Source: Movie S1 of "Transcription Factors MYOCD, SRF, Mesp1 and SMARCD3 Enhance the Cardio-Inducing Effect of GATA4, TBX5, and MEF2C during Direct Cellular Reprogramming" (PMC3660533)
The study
The authors force expression of combinations of cardiac transcription factors in cultured mouse embryonic fibroblasts (MEFs) and test how far the cells take on cardiomyocyte features. Some MEFs come from transgenic mice in which the cardiac Myh6 (myosin heavy chain) promoter drives eGFP and a puromycin-resistance gene.

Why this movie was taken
It is a control for the transgenic reporter. These MEFs were first made into induced pluripotent stem cells with one doxycycline-inducible lentivirus carrying Oct4, Sox2, Klf4 and Myc, then differentiated as embryoid bodies by the hanging droplet technique. Live culture is filmed. The first frame is greyscale, apparently transmitted light; the last is green, taken to be eGFP from the Myh6 reporter. Each fills the whole frame. Whether both show the same field is not stated. Exact day of differentiation, frame interval, playback speed and scale are not given; no clock or scale bar is visible in the two frames seen.

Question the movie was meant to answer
In the differentiated culture, which areas show reporter signal, and how do the cells there behave compared with their surroundings?

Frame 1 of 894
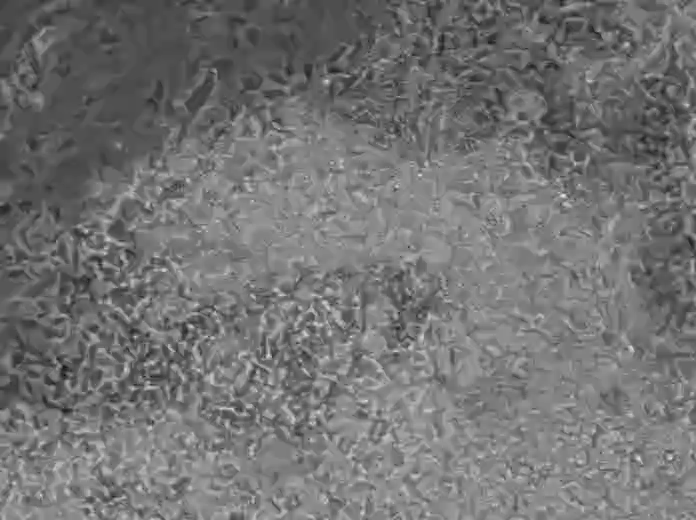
An embryoid body made from iPSCs has probably settled and spread here into a crowded, uneven tissue. Transmitted light shows densely packed, textured cell layers bordering a smoother, sparser zone with a few elongated cells at the margin, probably flattened outgrowth or nearly bare dish. Heavy compression blurs individual cell borders, so cell types cannot be read from shape.

These cells began as fibroblasts, were reset to pluripotency by Oct4, Sox2, Klf4 and Myc, and were then allowed to differentiate. In other embryoid bodies, aggregation and local signalling produce derivatives of all three germ layers, with some mesoderm becoming cardiomyocytes. Those cells switch on Myh6, assemble sarcomeres and often beat spontaneously: membrane depolarisation admits calcium, which triggers further release from the sarcoplasmic reticulum and drives myosin along actin. Gap junctions spread the excitation, so a patch contracts together and tugs passively on its neighbours.

The transgene should therefore mark the cardiac minority with eGFP, while non-cardiac cells stay dark. The test is whether reporter-positive areas coincide with rhythmic contraction, which would support the reporter as a cardiac readout in these MEFs. For now the tissue is an established, heterogeneous culture; a single unlabelled frame shows neither Myh6 activity nor beating.

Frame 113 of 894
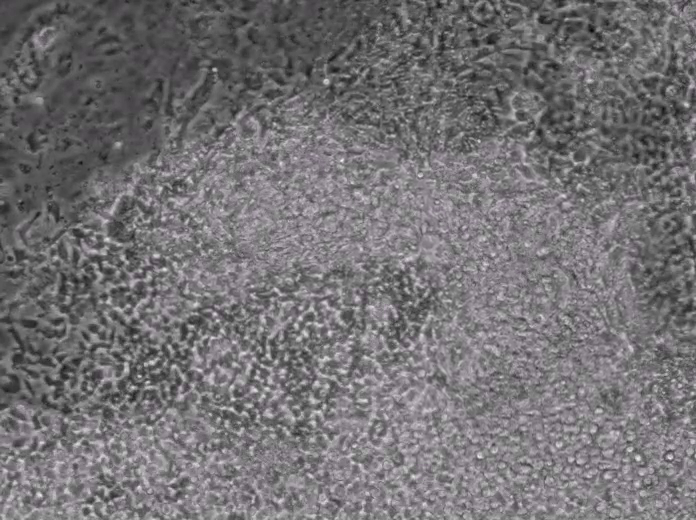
The compact sheet of the embryoid body outgrowth is already beating, in two separate places. Where it faces the sparse zone, its two ends move toward each other and recoil at about frames 3, 45 and 85. In the opposite arm, where the sheet curves down, cells converge on a point high in the arm at about frames 7, 39, 69 and 101. Each twitch lasts roughly 6-10 frames and the cells then return to the same places, as expected of sarcomeres that shorten on a calcium transient and of attached tissue that springs back. Opposed movement within each region rules out drift of the dish.

The regions do not fire together, so each probably has its own pacemaker, despite lying in an apparently continuous sheet. The cell-dense edge next to the sparse zone is dragged inward with each near beat, whereas the coarse network enclosed by the sheet and the rounder, phase-bright cells below barely move. The sparse zone holds scattered flattened cells, so it is thin outgrowth rather than bare dish.

Texture alone cannot identify cardiomyocytes, but rhythmic shortening with recoil is strong evidence for them. The gain in cell detail is video compression settling, not differentiation, and Myh6 activity is still unreported.

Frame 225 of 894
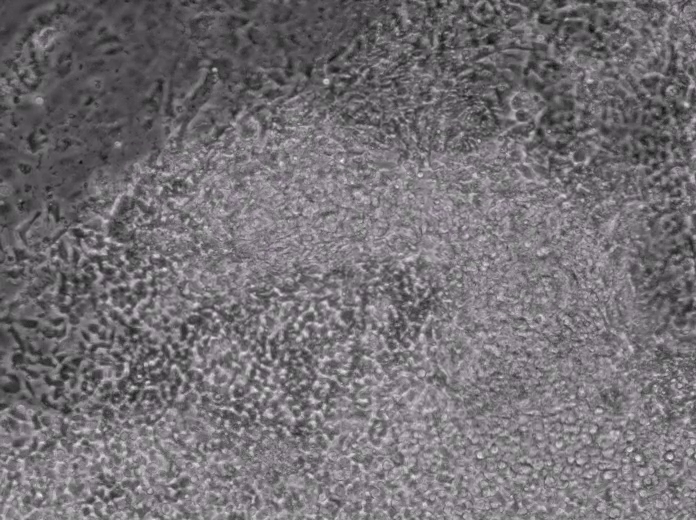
Both contractile regions of the sheet keep beating, each at its own steady rate. The region facing the sparse zone twitches at about frames 125, 169 and 209, one beat every 42 frames or so; the opposite arm twitches at about 133, 167 and 199, one every 32. The two nearly coincide around frame 168 and have separated again by the next beat. Cardiomyocytes that come into contact and interact normally fall into one shared rhythm (PMC5684290), so excitation probably does not pass reliably between these regions.

Within the region facing the sparse zone, opposite ends start moving within the two-frame sampling, which fits excitation spreading quickly through gap junctions, although mechanical pulling is also shared at once. The stretch of sheet between the two regions is pulled toward whichever one is contracting. The long cells at the outgrowth margin are tugged only slightly and return, keeping their attachment.

The coarse network and the rounded cells below move by less than about a tenth as much as the sheet. Contraction is therefore local, and its elastic recoil leaves no net spreading or retraction.

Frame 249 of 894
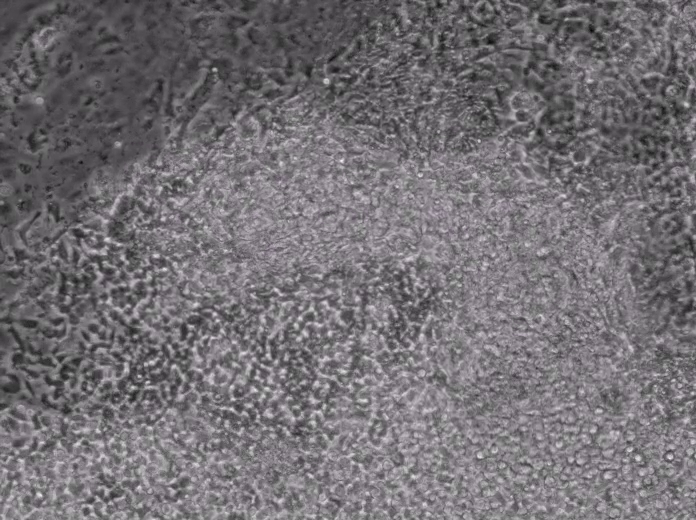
The sheet's two regions are out of step here: only the opposite arm beats. Its cells converge at about frame 231 and have recoiled by about 237, while the region facing the sparse zone stays relaxed throughout, with its last beat at frame 209 and its slower cycle not yet complete. During the arm's twitch, neighbouring sheet is pulled slightly toward it, but the region facing the sparse zone is not triggered.

This is what two independent pacemakers would look like. If excitation crossed the sheet, the arm's beat should have set off the other region, which had been at rest for more than a dozen frames and was probably no longer refractory. A strip of poorly coupled or non-cardiac cells between the two would explain the block.

The large rounded profile and neighbouring outlines just outside the sheet hold almost still, so they are at most passive. Whether the beating cells have Myh6 promoter activity awaits the eGFP view.

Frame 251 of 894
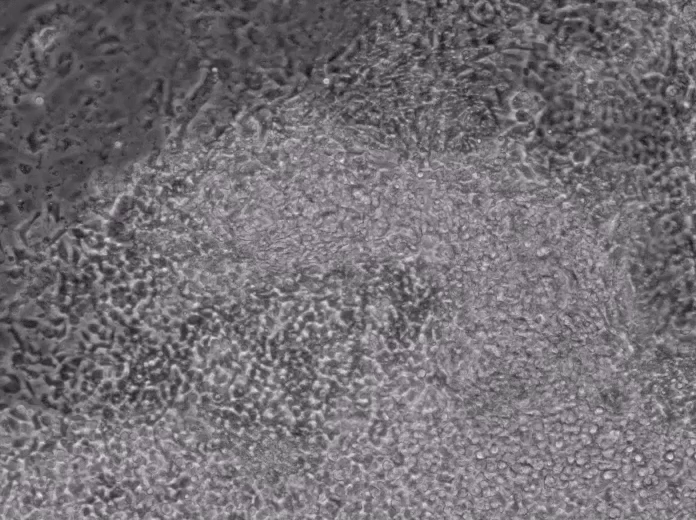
The tissue is between beats over these two frames. Neither the sheet region facing the sparse zone nor the opposite arm has begun to shorten, and both lie at the resting layout they return to after every twitch. In cardiomyocytes this is the phase when calcium has presumably been pumped back into the sarcoplasmic reticulum and the pacemaking cells are drifting toward their next threshold. About 42 frames have passed since the region facing the sparse zone last fired, roughly its usual interval, so its next beat is due.

The coarse network enclosed by the sheet keeps its branching cell borders, dark gaps and small ring-shaped profile in place, as it does even when the sheet contracts, so it is probably non-contractile. The finer grain that appears throughout is a refresh of the compressed image, not myofibrils forming.

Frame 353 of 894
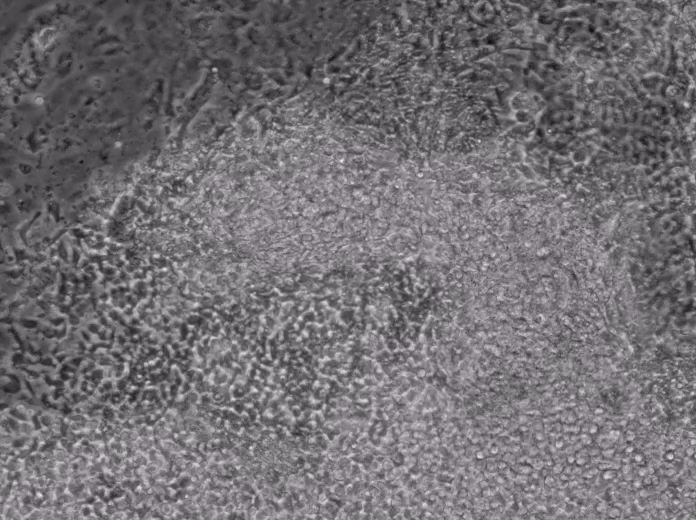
Both regions of the sheet go on beating at their own rates. The region facing the sparse zone contracts at about frames 253, 293 and 337, and the opposite arm at about 261, 293 and 325. At frame 293 they happen to fire together, and by the next cycle they have separated again, so the coincidence looks like two different rhythms crossing rather than lasting coupling.

In the region facing the sparse zone, cells at its two ends are drawn toward its middle, where tissue shortens in an elongated band; the rim around that band is stretched as it is pulled in. The arm converges on a spot near its upper end and moves roughly half as far, or less, perhaps because it is smaller, weaker or more firmly anchored.

The border beside the sparse zone is dragged inward with each near beat and springs back. The long cells reaching into the sparse zone are tugged only slightly, and the coarse network and rounded cells stay almost still. Rhythmic contraction is therefore confined to the sheet and its immediate margin, though whether its source is Myh6-active has still to come from the eGFP view.

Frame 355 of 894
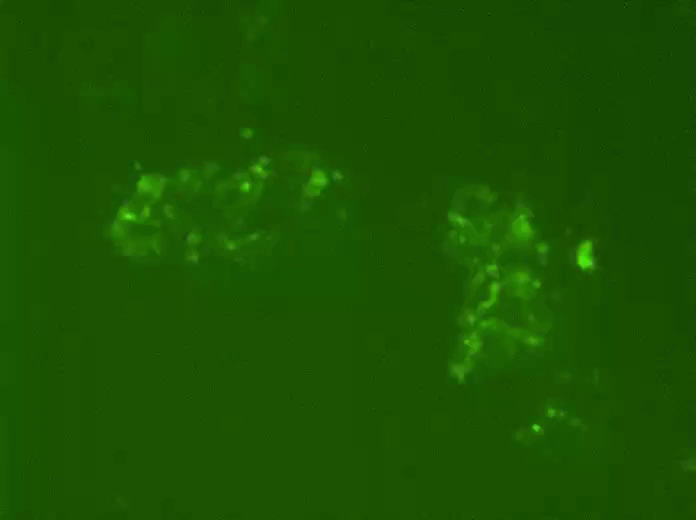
Some cells in the outgrowth have Myh6 promoter activity, or had it recently enough to retain eGFP. The cut to fluorescence reveals protein already made; the promoter did not switch on in two frames. Reporter-positive cells form two main patches, with a small cluster and one very bright cell apart from them.

If the field is unchanged, which the matching layout suggests, one patch, a loose ring, lies in the sheet region facing the sparse zone that was just seen beating, and the other lies in the beating opposite arm. Each zone where the tissue shortened most overlaps a reporter patch, so the contractions probably come from these Myh6-active cells. The movement itself spread well beyond them, as passive neighbours would be dragged along. The stretch between the patches, the coarse network and most of the outgrowth show little signal, and the network and outgrowth hardly moved. In other embryoid bodies carrying a Myh6-driven eGFP and puromycin-resistance transgene, eGFP-positive cells likewise formed beating clusters (PMC1896009).

Clustering probably reflects local mesoderm signalling or shared descent. Bright cells beside dim ones could differ in maturity, transgene silencing or depth; the isolated brightest cell could also be dying and autofluorescent. One fluorescent frame cannot itself show beating.

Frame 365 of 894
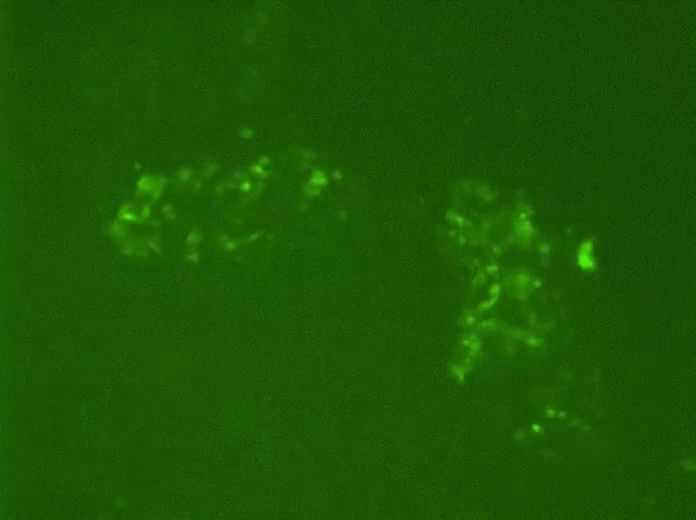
The reporter-positive cells hold their arrangement, and neither patch beats in these ten frames. In the ring, the patch facing the sparse zone, the bright cells at both ends keep their spacing. In the opposite arm, the winding chain of bright cells and the branch leaving it stay in place, as does the isolated brightest cell beside that patch. So short a stretch fits easily into the rest between beats: in transmitted light these same regions paused for 20 to 30 frames at a time.

The steady pattern is expected, since eGFP in other cells typically lasts for hours to a day. eGFP brightness does not follow calcium either, so excitation has to show as cells moving. The late sharpening is the image refreshing, not promoter induction. It resolves part of the patches' haze into small bright cells with dim gaps, so Myh6-active cells are probably interspersed with negative or weakly expressing ones. Such mixing could slow gap-junction conduction or add passive load.

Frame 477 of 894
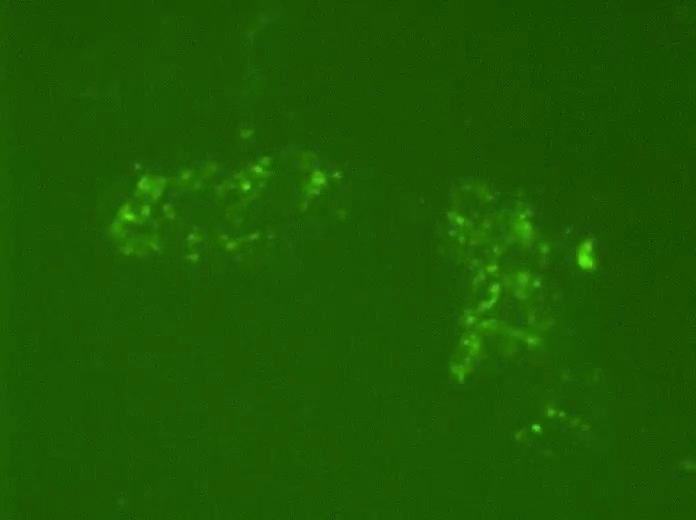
Both Myh6-reporter patches beat, each at its own rate. The ring, the patch facing the sparse zone, contracts at about frames 373, 411 and 451: its near-end cells, closest to the other patch, and those in the middle of the same side move toward the far end, the far-end cells move the opposite way, and all recoil within about 8-10 frames. The distance between its ends shortens by about 4%. The other patch contracts at about 379, 409, 439 and 469, with movements about a quarter as large: its upper cells and its winding chain approach each other. Because reporter cells themselves converge and recoil, Myh6 activity and contraction coincide in both places.

The isolated brightest cell is pulled toward the second patch at each of that patch's beats and then returns. It keeps its shape, so it is probably a passive or weakly coupled passenger; it neither blebs nor fragments.

The ring has bright cells around a dim interior. In transmitted light that interior is continuous sheet and shortened with the rest, so non-cardiac or weakly expressing cells are likelier there than a cavity. The eGFP pool is roughly steady.

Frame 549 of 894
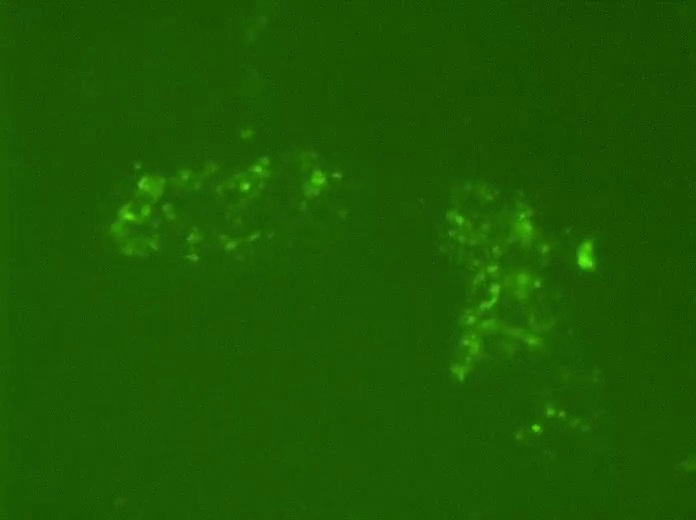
Both reporter-positive patches keep beating. The ring contracts at about frames 487 and 527. The bright cells at its near end and in the middle of the same side shift toward the far end, the far-end cells shift the opposite way, and all recoil, so this is true shortening and not drift of the dish. The cells along the ring's opposite side are drawn inward about a third as far, and the lone dim cell beside the ring moves too little to measure.

The opposite patch contracts at about 501 and 531. Its upper cells and its winding chain close on each other slightly, and the isolated brightest cell beside it is tugged toward the patch each time. The first of these beats falls well after a ring beat and the second only a few frames after one, so the two patches are not following each other at a fixed delay.

Shared excitation would explain why ring cells move together, but eGFP cannot show which cells generate force, because weakly expressing or passive neighbours may be carried along. The eGFP pool stays steady.

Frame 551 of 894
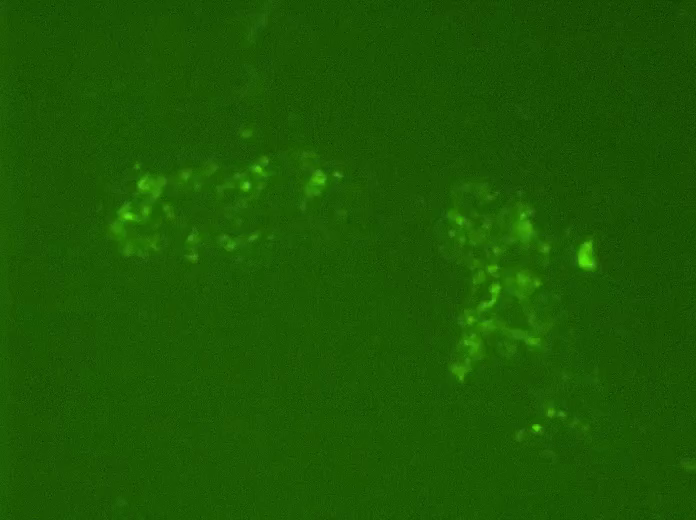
The Myh6-reporter tissue is at rest over these two frames. The ring facing the sparse zone holds the layout it recovered after its last beat, and in the opposite patch the winding chain, the branch below it and the isolated brightest cell keep their spacing. Both patches spend most of each cycle relaxed, so two still frames are expected and say nothing against their beating.

The image has refreshed, which changes the finest texture of both patches while the larger bright cells and dim gaps persist. The eGFP cannot have redistributed between cells that fast. The reading of small bright cells finely interspersed with negative ones is therefore less secure; some of the haze is probably out-of-focus signal from cells at other depths. The coarser patchiness of Myh6 reporter expression still holds.

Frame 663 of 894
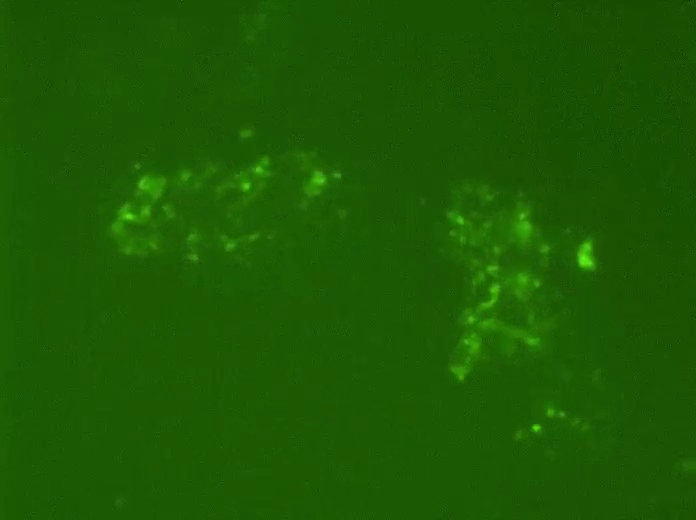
Both Myh6-reporter patches are beating steadily. The ring contracts three times, at about frames 567, 605 and 645. Cells at its near end and in the middle of the same side move toward its far end, far-end cells move the opposite way, and its ends approach by about 4% before recoiling. The cells along the ring's opposite side are drawn inward about a third as far, perhaps because they lie close to the axis of shortening or are more firmly attached. The opposite patch contracts four times, at about 561, 593, 623 and 653, with much smaller movements.

Each rhythm stays regular, about 39 and 30 frames per beat, while the delay between them keeps changing. Two independent pacemakers explain this best, because contacting, interacting cardiomyocytes synchronise (PMC5684290). The dim stretch between the patches is the likely break in conduction.

The isolated brightest cell is tugged toward the second patch in time with that patch and not with the ring, which fits a local mechanical pull. eGFP brightness stays about steady, as expected for a long-lived protein that does not report calcium.

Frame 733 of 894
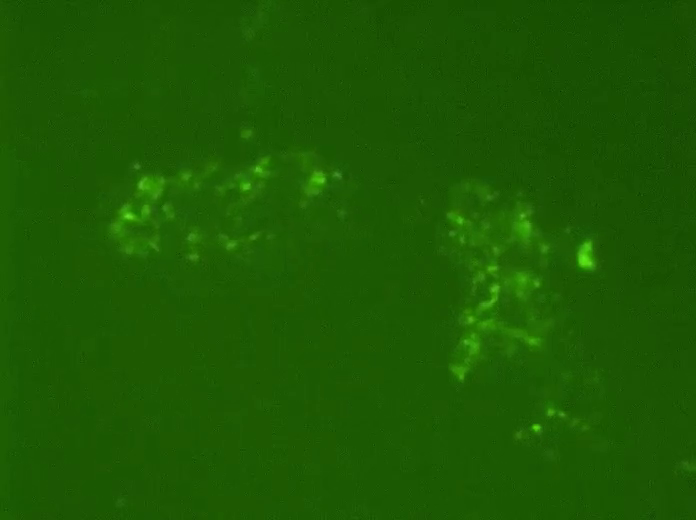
The ring beats at full strength at about frames 683 and 721. Its near-end and middle cells move toward the far end while far-end cells move the other way, and the ends approach by the same 4% or so as in earlier beats, so the contractions have not weakened. Near-end and middle cells move together within the sampling, as expected of one shared twitch. The cells then regain their starting layout, without sustained contracture or net remodelling. The lone dim cell beside the ring hardly moves, which argues against dish drift.

The opposite patch beats at about 683 and 713. At 683 both patches contract together, and at their next beats the opposite patch leads by about eight frames. A chance meeting of two rhythms of different period explains this better than coupling. The isolated brightest cell is again pulled toward the second patch on each of its beats. eGFP brightness is steady.

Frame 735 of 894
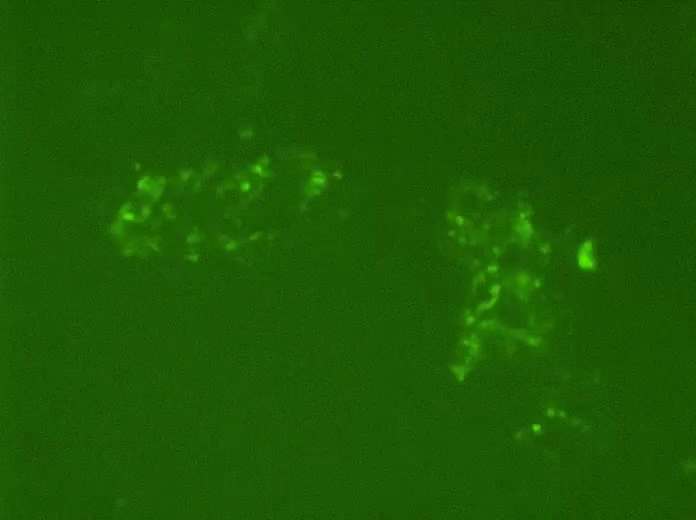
Both Myh6-reporter patches are at rest over these two frames, with no shortening or recoil. In the ring, the bright near-end cells, the pair in the middle of the same side and the far-end cluster all keep their spacing, and the lone dim cell beside the ring stays put. The other patch and the isolated brightest cell are also still.

The slight softening of some cells and sharpening of others is the compressed image refreshing, not a change in eGFP. Because the refreshed image puts the cells in the same places, the return seen after the last beats was real relaxation. That fits cardiomyocytes between beats: calcium has presumably been pumped back into the sarcoplasmic reticulum, myosin has let go of actin, and the elastic tissue has regained its resting length. Each patch spends most of its cycle in this state.

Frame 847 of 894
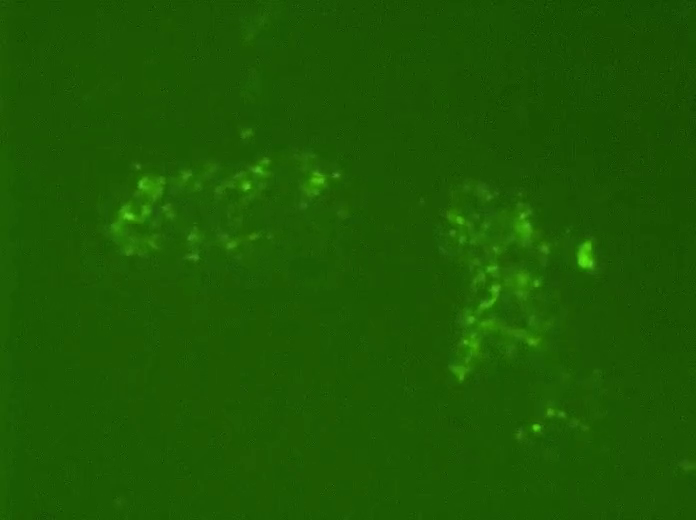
Both reporter-positive patches keep beating without pause. The ring contracts at about frames 760, 801 and 841, each time bringing its ends about 4% closer and then recoiling. The opposite patch contracts at about 741, 771, 801 and 835, its upper cells and winding chain closing slightly on each other while the isolated brightest cell is tugged toward it. The two fire together near 801 and are several frames apart at the beats before and after.

The intervals stay regular in both patches, so there is no sign of the stop-start firing that immature cardiomyocytes can show, nor of contracture, since each beat ends at the resting layout. A faster patch that never captures the slower one, although they lie in one sheet, again points to excitation failing to cross the dim stretch between them.

eGFP stays roughly steady, with no obvious bleaching or build-up, so brightness tells us which cells have had Myh6 activity, while only movement tells us when they contract.

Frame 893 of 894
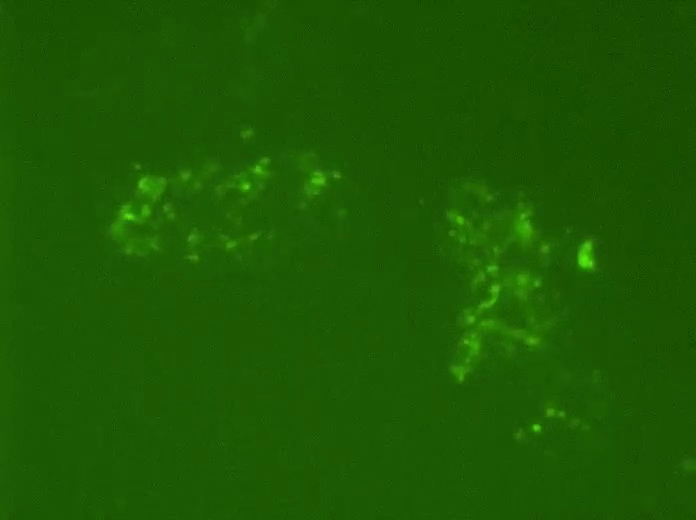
Each reporter-positive patch beats once more before the movie ends. The opposite patch contracts at about frame 865, tugging the isolated brightest cell toward it, and the ring contracts at about 881, with its near-end and middle cells moving toward the far end, the far-end cells moving the opposite way, and full recoil. The ring's shortening is as large as in earlier beats. Both end at their resting layout, and eGFP stays steady.

Overall, eGFP marks only part of the outgrowth, and both of its main patches beat rhythmically, at the same places where the sheet was seen contracting in transmitted light. This supports the reporter as a marker of cells that have become working cardiomyocytes. The surroundings seen in transmitted light hardly moved, except for neighbours dragged by the patches. Movement cannot prove that every reporter-positive cell contracts, nor that no dark cell within the shortening zones helps; the small outlying cluster shows no clear beat of its own.

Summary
An embryoid body outgrowth contains a cardiac minority that is beating throughout the movie. From frame 1 to about 353, transmitted light shows a compact sheet contracting in two places. The region facing the sparse zone twitches about every 42 frames, its ends drawn together and then recoiling; the opposite arm twitches about every 32 frames, with smaller movements. The coarse network and rounded cells beside the sheet barely move, and the tissue returns to the same resting layout after each beat.

From frame 355 the fluorescence view shows Myh6-reporter eGFP in two main patches, a small cluster and an isolated, very bright cell. If the field is unchanged, as matching positions and rhythms suggest, a loose ring of reporter cells lies in the region facing the sparse zone, and a patch with a winding chain and branch lies in the opposite arm. Both keep beating, the ring about every 39 frames (14 beats) and the other about every 30 (17 beats). The ring's ends approach by about 4% per beat, without weakening. eGFP stays roughly steady.

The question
The movie answers this well. Reporter signal occupies two patches, a small cluster and a lone cell, and both patches contract rhythmically. In transmitted light the zones of strongest shortening overlap them. The surroundings do not beat on their own: they are nearly still, or are dragged by the nearest patch. The reporter is therefore supported as a marker of contracting cardiac tissue.

Some limits remain. Movement extends beyond the reporter cells, and pulling cannot be separated cell by cell from active contraction, so dark cells inside the shortening zones may contribute. The small cluster shows no clear beat of its own. Rates can be given only per frame, because playback speed is unknown; the slightly shorter intervals in fluorescence could reflect playback, warming or light.

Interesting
1. Two patches in one sheet keep different steady rhythms, at times firing together and then separating. Contacting, interacting cardiomyocytes normally synchronise (PMC5684290), so the dim stretch between them probably blocks conduction; in transmitted light it is pulled passively by whichever patch contracts. I am confident of the independence here, less so of its cause. Calcium imaging across the gap with pacing of one patch, then connexin 43 and α-actinin staining, would test it.

2. The ring moves several times farther than the other patch, and its near-end and middle cells move farthest. This could reflect more force, softer surroundings or cell alignment. I am sure of the pattern but not the cause. Traction-force microscopy with calcium imaging could separate force from anchoring.

3. The isolated brightest cell is tugged toward the second patch at each of that patch's beats, and the ring's dim interior shortens with the ring. Reporter level and movement therefore do not match cell by cell. Passive pulling, weak expression or transgene silencing could explain this. Confocal imaging with troponin T and endogenous Myh6 RNA staining would distinguish silenced cardiomyocytes from non-cardiac passengers.

